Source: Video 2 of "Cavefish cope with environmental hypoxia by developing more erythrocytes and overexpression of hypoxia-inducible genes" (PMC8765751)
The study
The authors compare the surface-dwelling and cave-dwelling forms of one fish species, Astyanax mexicanus, to study how animals deal with low-oxygen cave water. They examine blood cell development, growth and oxygen-sensitive genes in embryos and larvae.

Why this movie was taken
It is an example of the live recordings used to count circulating blood cells; a companion movie shows a surface fish. This one shows an untreated cavefish (laboratory stock from the Pachón cave), about 36 hours after fertilisation, immobilised with tricaine. It is a single-panel colour transmitted-light view, with no stain or fluorescent marker. The region of interest is the Duct of Cuvier, a vessel running over the yolk between the posterior cardinal vein and the heart; the circulatory system is still partly open at this stage. Recordings were made for 10 s with an eyepiece camera on a stereoscope or compound microscope at 50x. The file has 180 frames; the frame interval is not stated, and there is no clock or scale bar.

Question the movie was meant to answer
How many blood cells move through the Duct of Cuvier over the yolk in a cavefish, and how does this compare with a surface fish?

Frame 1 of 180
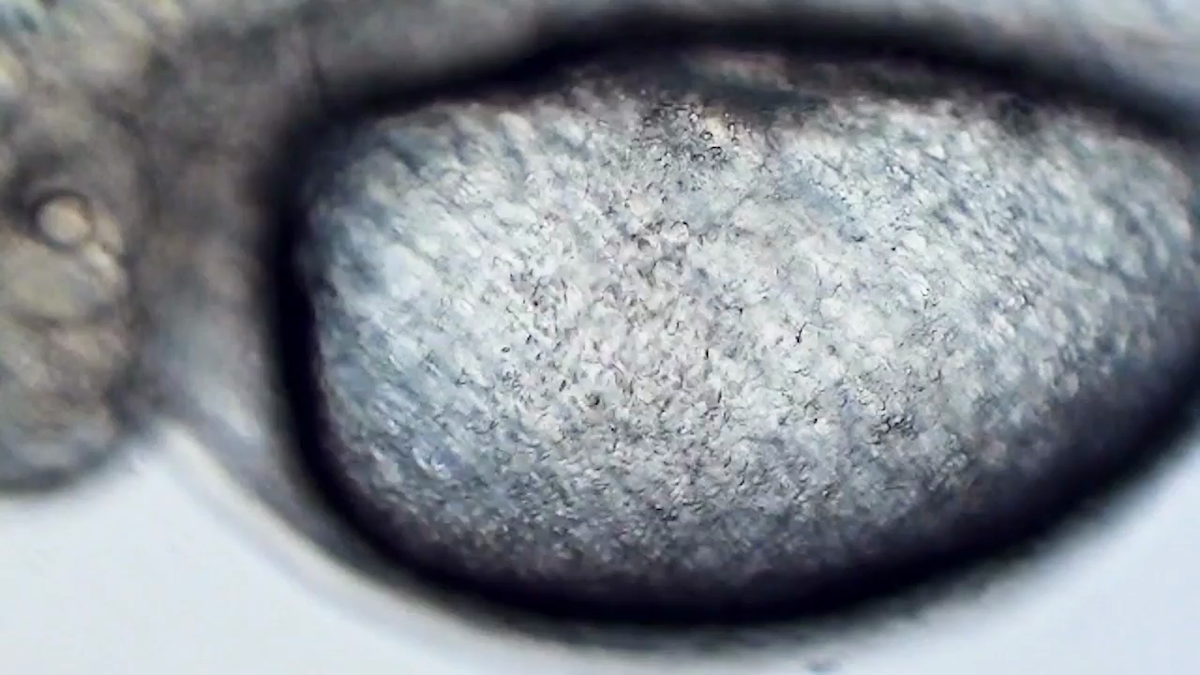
This Pachón cavefish embryo, about 36 hours old, still feeds on its yolk and uses the yolk surface as a venous route. The Duct of Cuvier collects blood from the posterior cardinal vein along the trunk and spreads it across the yolk in a broad, partly open channel toward the heart's inflow end, in the space between head and yolk. In related fish embryos such as zebrafish, most circulating cells at this stage are primitive, nucleated erythrocytes made in early mesoderm; they carry haemoglobin, although small embryos can also take up much of their oxygen by diffusion through the skin. The recording samples how many such cells pass through the duct, for comparison with surface fish, so as to ask whether cave ancestry has changed blood production before any low-oxygen treatment.

The embryo lies with its head, including a small round body that is probably the eye lens, in front of the large yolk. Without stain, cells stand out only by refraction and faint absorption. Fine dark flecks crowd the middle of the yolk, where blood cells could be passing, but yolk and overlying skin also give texture. One still frame cannot separate them or show flow; displacement between frames will.

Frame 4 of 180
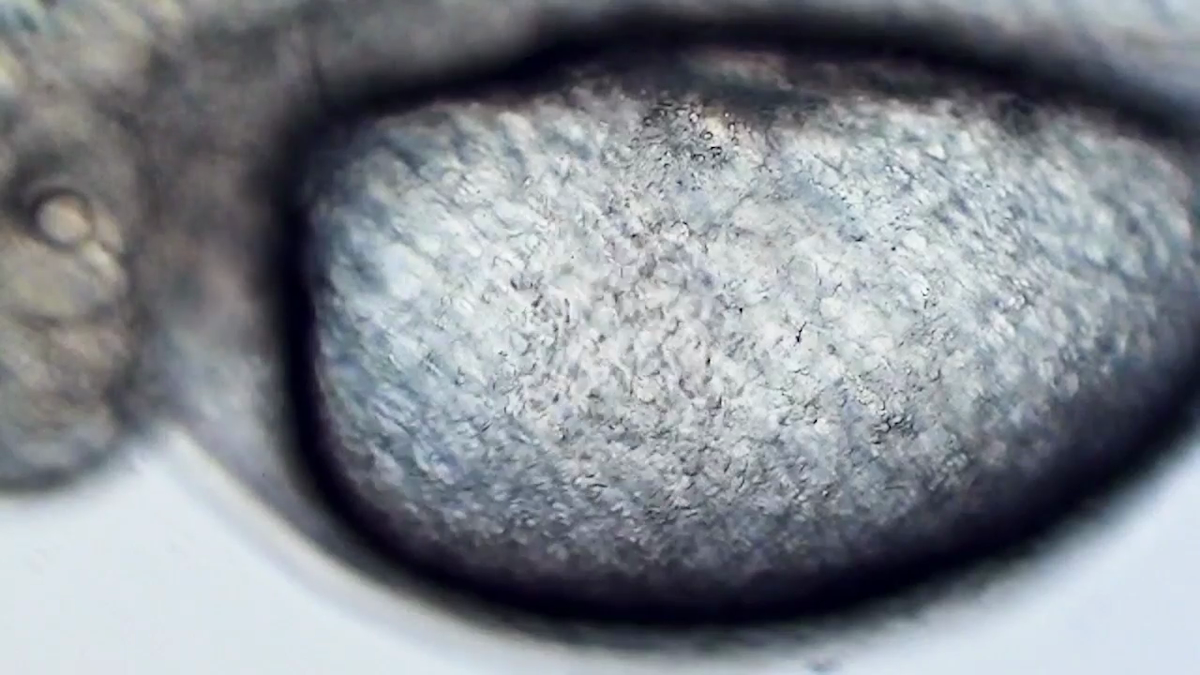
The heart is beating in the space between head and yolk, and blood cells are crossing the yolk toward it. Over these few frames the tissue there changes shade: a brownish-pink patch becomes more distinct, while the yolk's front face draws back slightly from the head. The eye lens and the rest of the yolk outline stay put, so this is local movement rather than drift of the embryo. Probably a heart chamber is filling and pressing on the yolk, its tint coming from haemoglobin-bearing cells, but the chamber wall is too blurred to tell filling from contraction.

The flecks on the mid-yolk step together away from the trunk and down the yolk, by roughly half to one cell length per frame, while the coarser texture around them holds still. They are therefore circulating cells, most likely primitive erythrocytes, carried in a broad duct rather than a narrow tube. Although they overlap, many can be followed from one frame to the next. Cells nearer the front and middle of the channel move almost twice as fast as those near its rear margin, as expected if drag slows blood along the channel's edge.

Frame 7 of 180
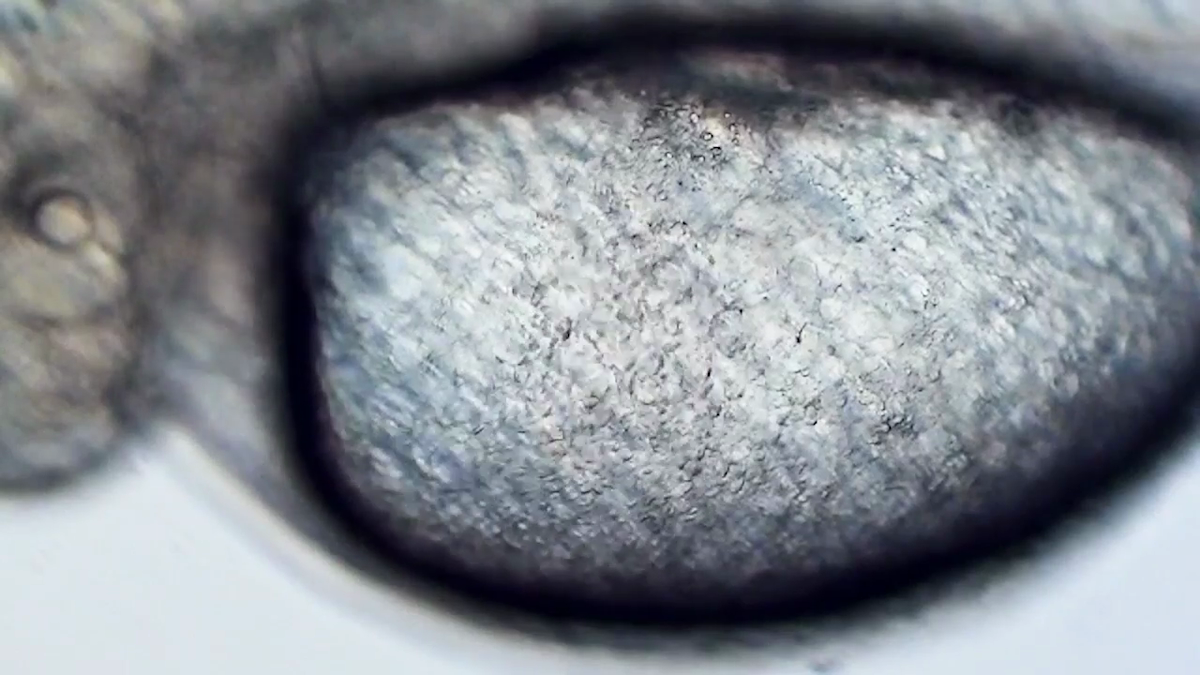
The heart moves on through its beat while blood cells keep streaming over the yolk. Between head and yolk, the dark spot seen earlier fades and the pinkish tint now lies against the yolk's front face, whereas the lens and yolk outline hold nearly still. Probably blood is shifting between heart regions as one contracts and another fills, though wall movement alone could also change the tint. If the file spans the stated 10 s, this interval is about 0.2 s, a plausible fraction of an embryonic fish heartbeat.

The moving cells stay within a sharply bounded band that starts narrow at the trunk, widens down the middle of the yolk and bends toward the head along the lower front. The upper front and the rear of the yolk keep their coarse texture, with no obvious traffic. Blood therefore follows a defined route, consistent with the Duct of Cuvier, even if that route is not fully walled. Over these frames cells on the mid-yolk step straight down, while those at the lower front step forward toward the heart, so the turn in the stream is seen directly.

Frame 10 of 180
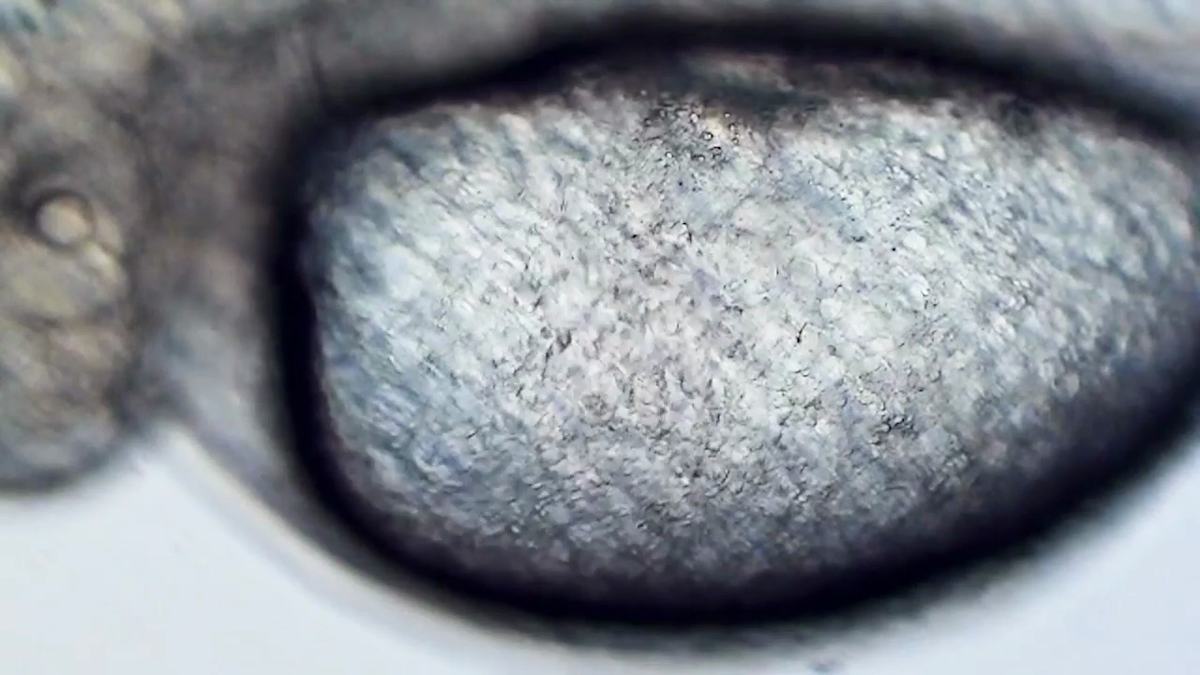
The heart continues its cycle, and the yolk behaves as a soft cushion behind it. Beside the heart, the upper part of the yolk's front face, which drew back earlier, now bulges slightly toward the head and the pinkish streak against it becomes less distinct, while the lens stays fixed. Probably the adjoining chamber is emptying and releasing its pressure on the yolk, though its blurred wall leaves the phase uncertain.

Blood cells keep stepping down the mid-yolk and forward along its lower front, at about the pace seen before. The venous stream therefore does not visibly surge as the heart changes phase. Many cells look more drawn out by the end of the interval; since their steps are no longer than before, this is more likely tumbling of flattened cells or smearing by the recording than faster flow. Near the front margin, a compact dark group of several overlapping cells drifts downstream with its neighbours. A few dark specks outside the stream stay put, probably surface texture or arrested cells, and should not be counted as circulating.

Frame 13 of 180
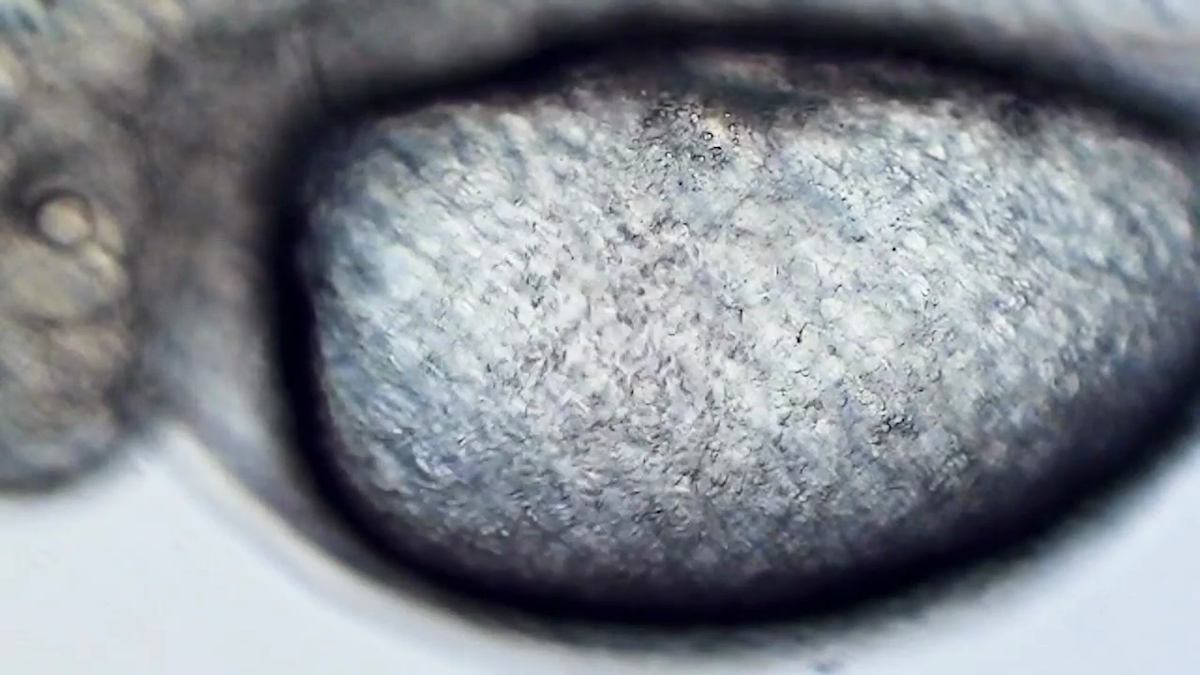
The heart keeps beating, and the cells crossing the yolk travel as loose individuals rather than as a packed column. Between head and yolk, the lower tissue turns paler while the brownish-pink tint weakens and stays nearer the top, and the yolk's front face barely moves. Blood is probably shifting between chambers, but a wall swinging through the light path would look similar, so the phase remains open.

Near the front margin of the stream, the compact dark group keeps drifting downstream and opens into separate dark cells. The same cells can be followed through the change, so the group is spreading apart rather than being replaced. This happens where the channel fans out and starts to turn forward, so diverging flow probably pulls neighbouring cells apart. Cells on the mid-yolk otherwise keep their pace; one step here is about twice as long across the whole stream, which fits a frame missing from the recording rather than a surge. The stream's front margin stays in place beside the quiet upper front yolk, so the route persists as its cells move on.

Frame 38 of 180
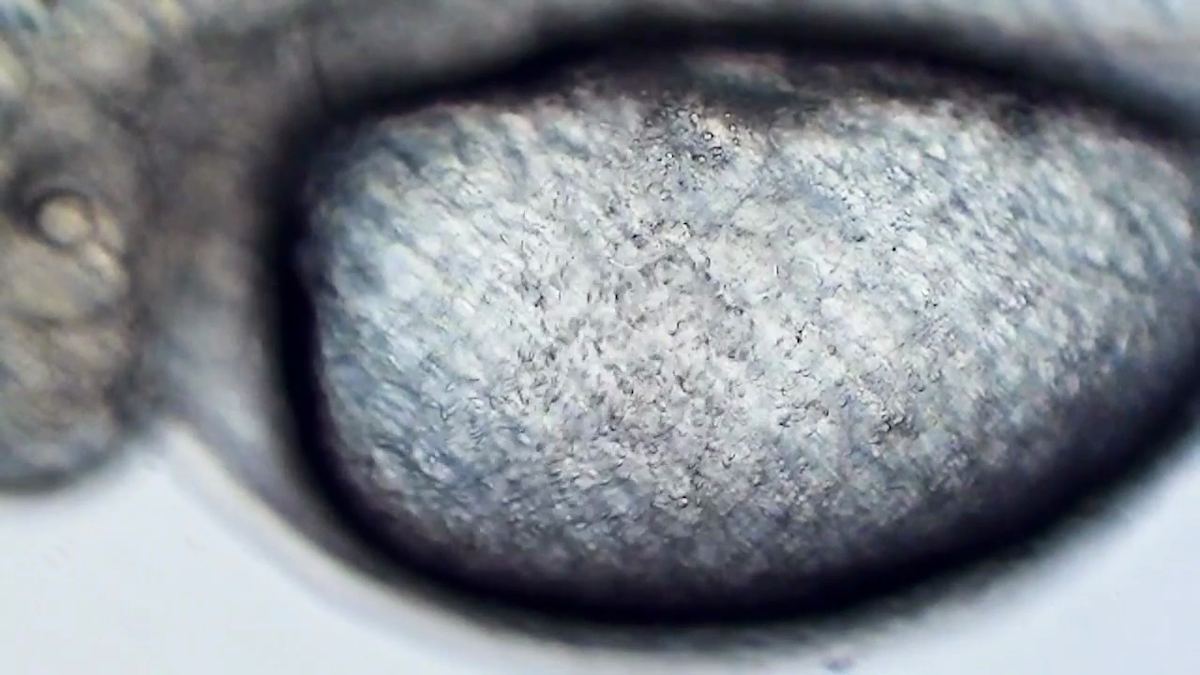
The heart keeps drawing blood across the yolk in a steady, repeating pattern, and the circulation has not visibly changed state. If the file spans 10 s, this interval is about 1.4 s, or two beats. The brownish tint between head and yolk comes and goes with the beat, and the yolk's front face rocks slightly with it, while the rest of the yolk outline holds apart from one brief jolt of the whole view.

New cells occupy the mid-yolk, but the stream keeps its width, its front margin and its similar crowding, roughly 300 cell marks at a time, so venous return is probably matching what the heart pumps out. The cells advance at nearly the same speed through each beat. Flow here is thus almost continuous although the heart pulses, probably because passage through the small trunk vessels and compliant veins has damped the pulse.

Many marks lie steeply on the mid-yolk and more nearly level at the lower front, matching the measured turn of the stream toward the heart, as expected if elongated cells align with flow. The same few dark specks stay put, confirming they are not circulating.

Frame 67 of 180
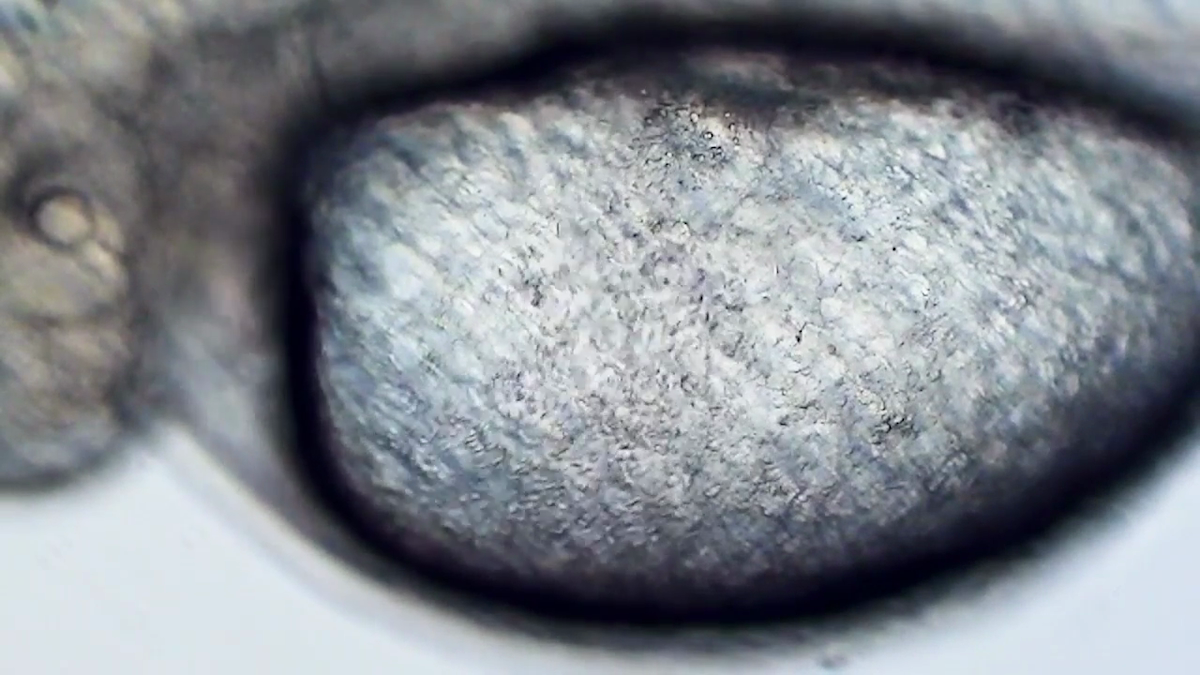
The heart is still filling and emptying at a regular pace, and the venous return across the yolk stays in the same state. Between head and yolk, the pinkish-brown tint beside the yolk fades and returns about every 12 to 13 frames. If the file spans 10 s, that is roughly 0.7 s per beat, or a little under 90 beats per minute. Tricaine can slow fish hearts, so this may underestimate the natural rate.

The yolk's upper front face is smoother while the tint lies against it and shows a small bulge when the tint weakens. This repeat supports the earlier idea that a blood-filled chamber presses on the soft yolk as it fills, though which chamber remains unclear.

Different cells now occupy the mid-yolk and lower front, yet the stream keeps its route, width, speed and crowding. Inflow to the duct is therefore probably keeping up with what the heart takes away, with no sign of pooling or depletion over a few beats. Because the stream hardly pulses, a count at the duct depends little on which part of the beat it starts in; its size is set by how many cells the channel holds and how fast they move.

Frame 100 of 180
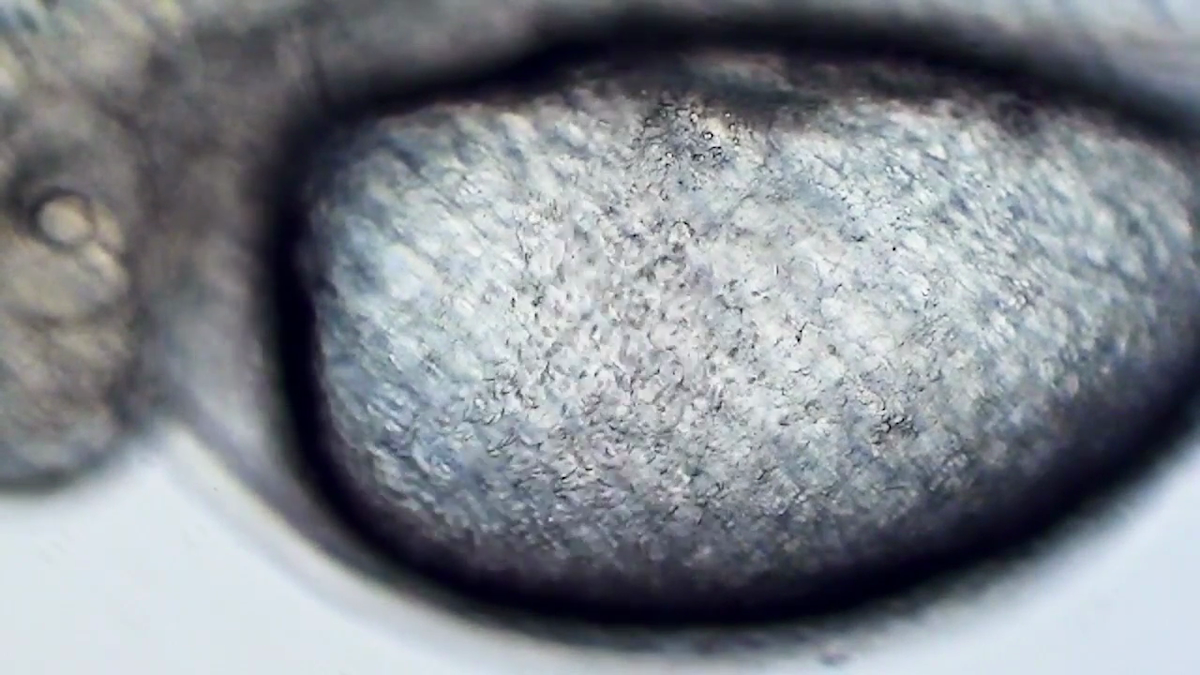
The heart is still beating at its earlier rhythm, and blood still returns across the yolk by the same route, so the circulation has not visibly changed state. About two to three beats separate these frames and leave the heart in a different phase. The pinkish tint beside the yolk is now weak and the yolk's upper front face bulges slightly, the same pairing noted before.

Different cells occupy the stream, but it remains broad, with similar crowding and a quiet upper front yolk. Near its front margin many cells stand apart as short, dark commas, consistent with flattened, probably primitive erythrocytes seen edge-on. They are not moving more slowly than before, so their outline says more about their tilt and the recording than about the flow.

At the pace seen here a cell needs about seven beats, close to half the recording, to travel from the upper yolk to its front edge. Most cells are therefore probably counted only once in 10 s. A count of passages still depends on flow rate as well as cell number, so comparing cavefish with surface fish also needs heart rate, channel width and cell density.

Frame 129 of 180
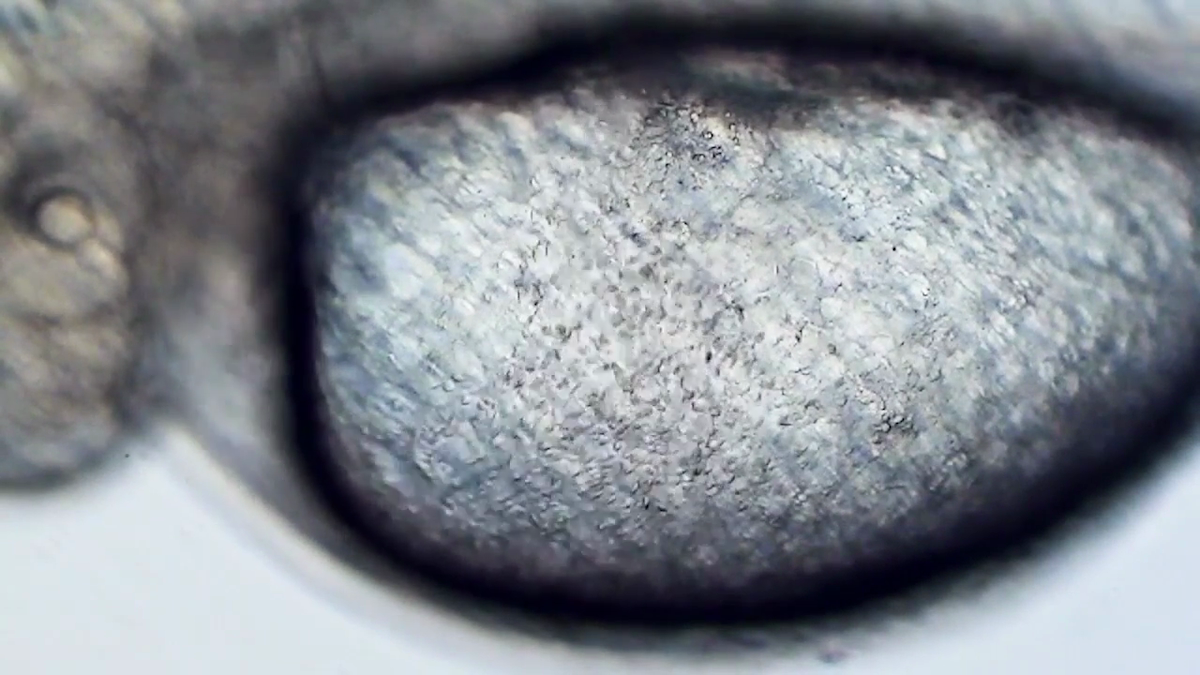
The circulation has kept the same state over another two to three beats. The pinkish tint beside the yolk still fades and returns in about 12 frames, so the heart is not visibly slowing, and tricaine is probably not progressively depressing it within this recording. In the current phase the tint is strong, and the yolk's front face is smoother and set slightly back from the head. That again fits a blood-filled chamber pressing on soft yolk.

Different cells fill the stream, which keeps its route, breadth, speed and approximate crowding, without visible stasis. Many again stand apart as crisp commas, although the heart is now in nearly the opposite phase to the previous frame, and only one frame earlier they looked smeared. Crispness can thus change within a single frame while the cells' pace does not. Tumbling of flattened cells, changes in their depth and the camera's exposure or compression probably contribute, so cell sharpness is a poor guide to flow speed.

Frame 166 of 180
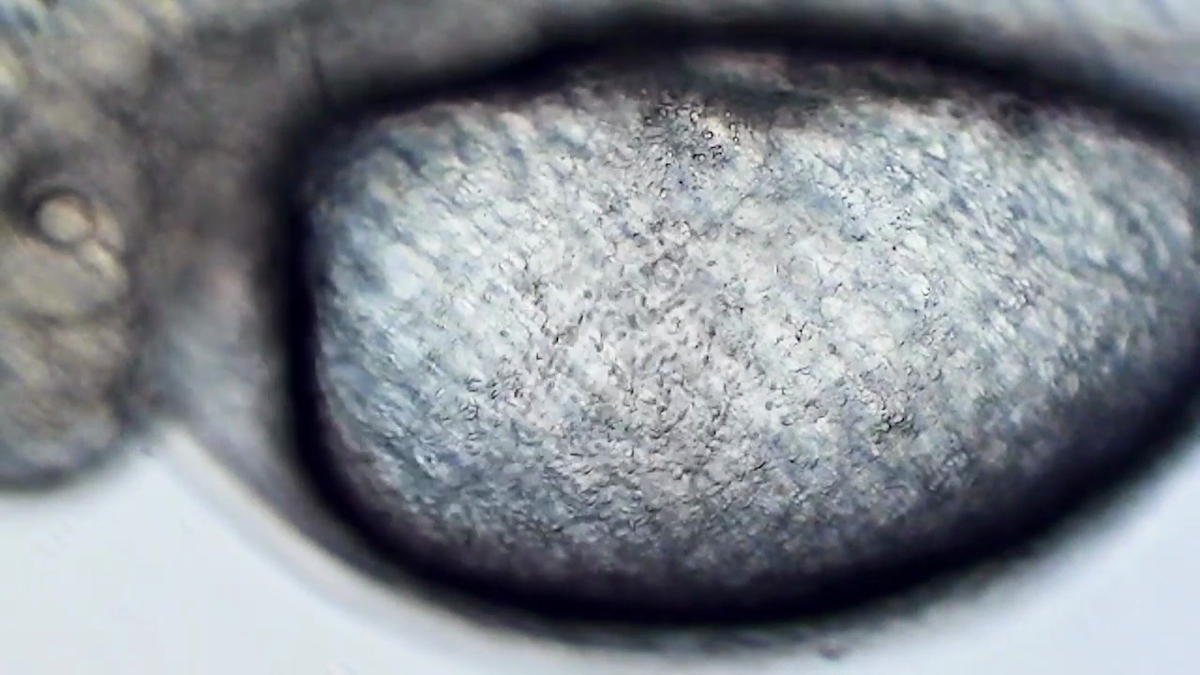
The heart and the venous return hold the same working state over roughly three more beats. The tint between head and yolk again fades and comes back in about 12 frames, so the rate has not visibly drifted. When it is strong, as now, the yolk's upper front face is fairly smooth; midway through the beat, when it weakens, the face shows a slight bulge, which again fits a filling chamber pressing on soft yolk.

Different cells occupy the mid-yolk and lower front, with similar crowding and pace and a quiet upper front yolk. A dark cluster low on the rear yolk has not moved, so it lies outside the flow. The duct is carrying a steady supply of cells, probably primitive erythrocytes, on the order of 40 per beat across the mid-yolk. Whether any of them are on a second circuit cannot be told, because crossing the yolk alone takes about seven beats. The steadiness makes a 10 s count reasonably representative of this embryo, but whether cavefish carry more cells than surface fish needs matched recordings.

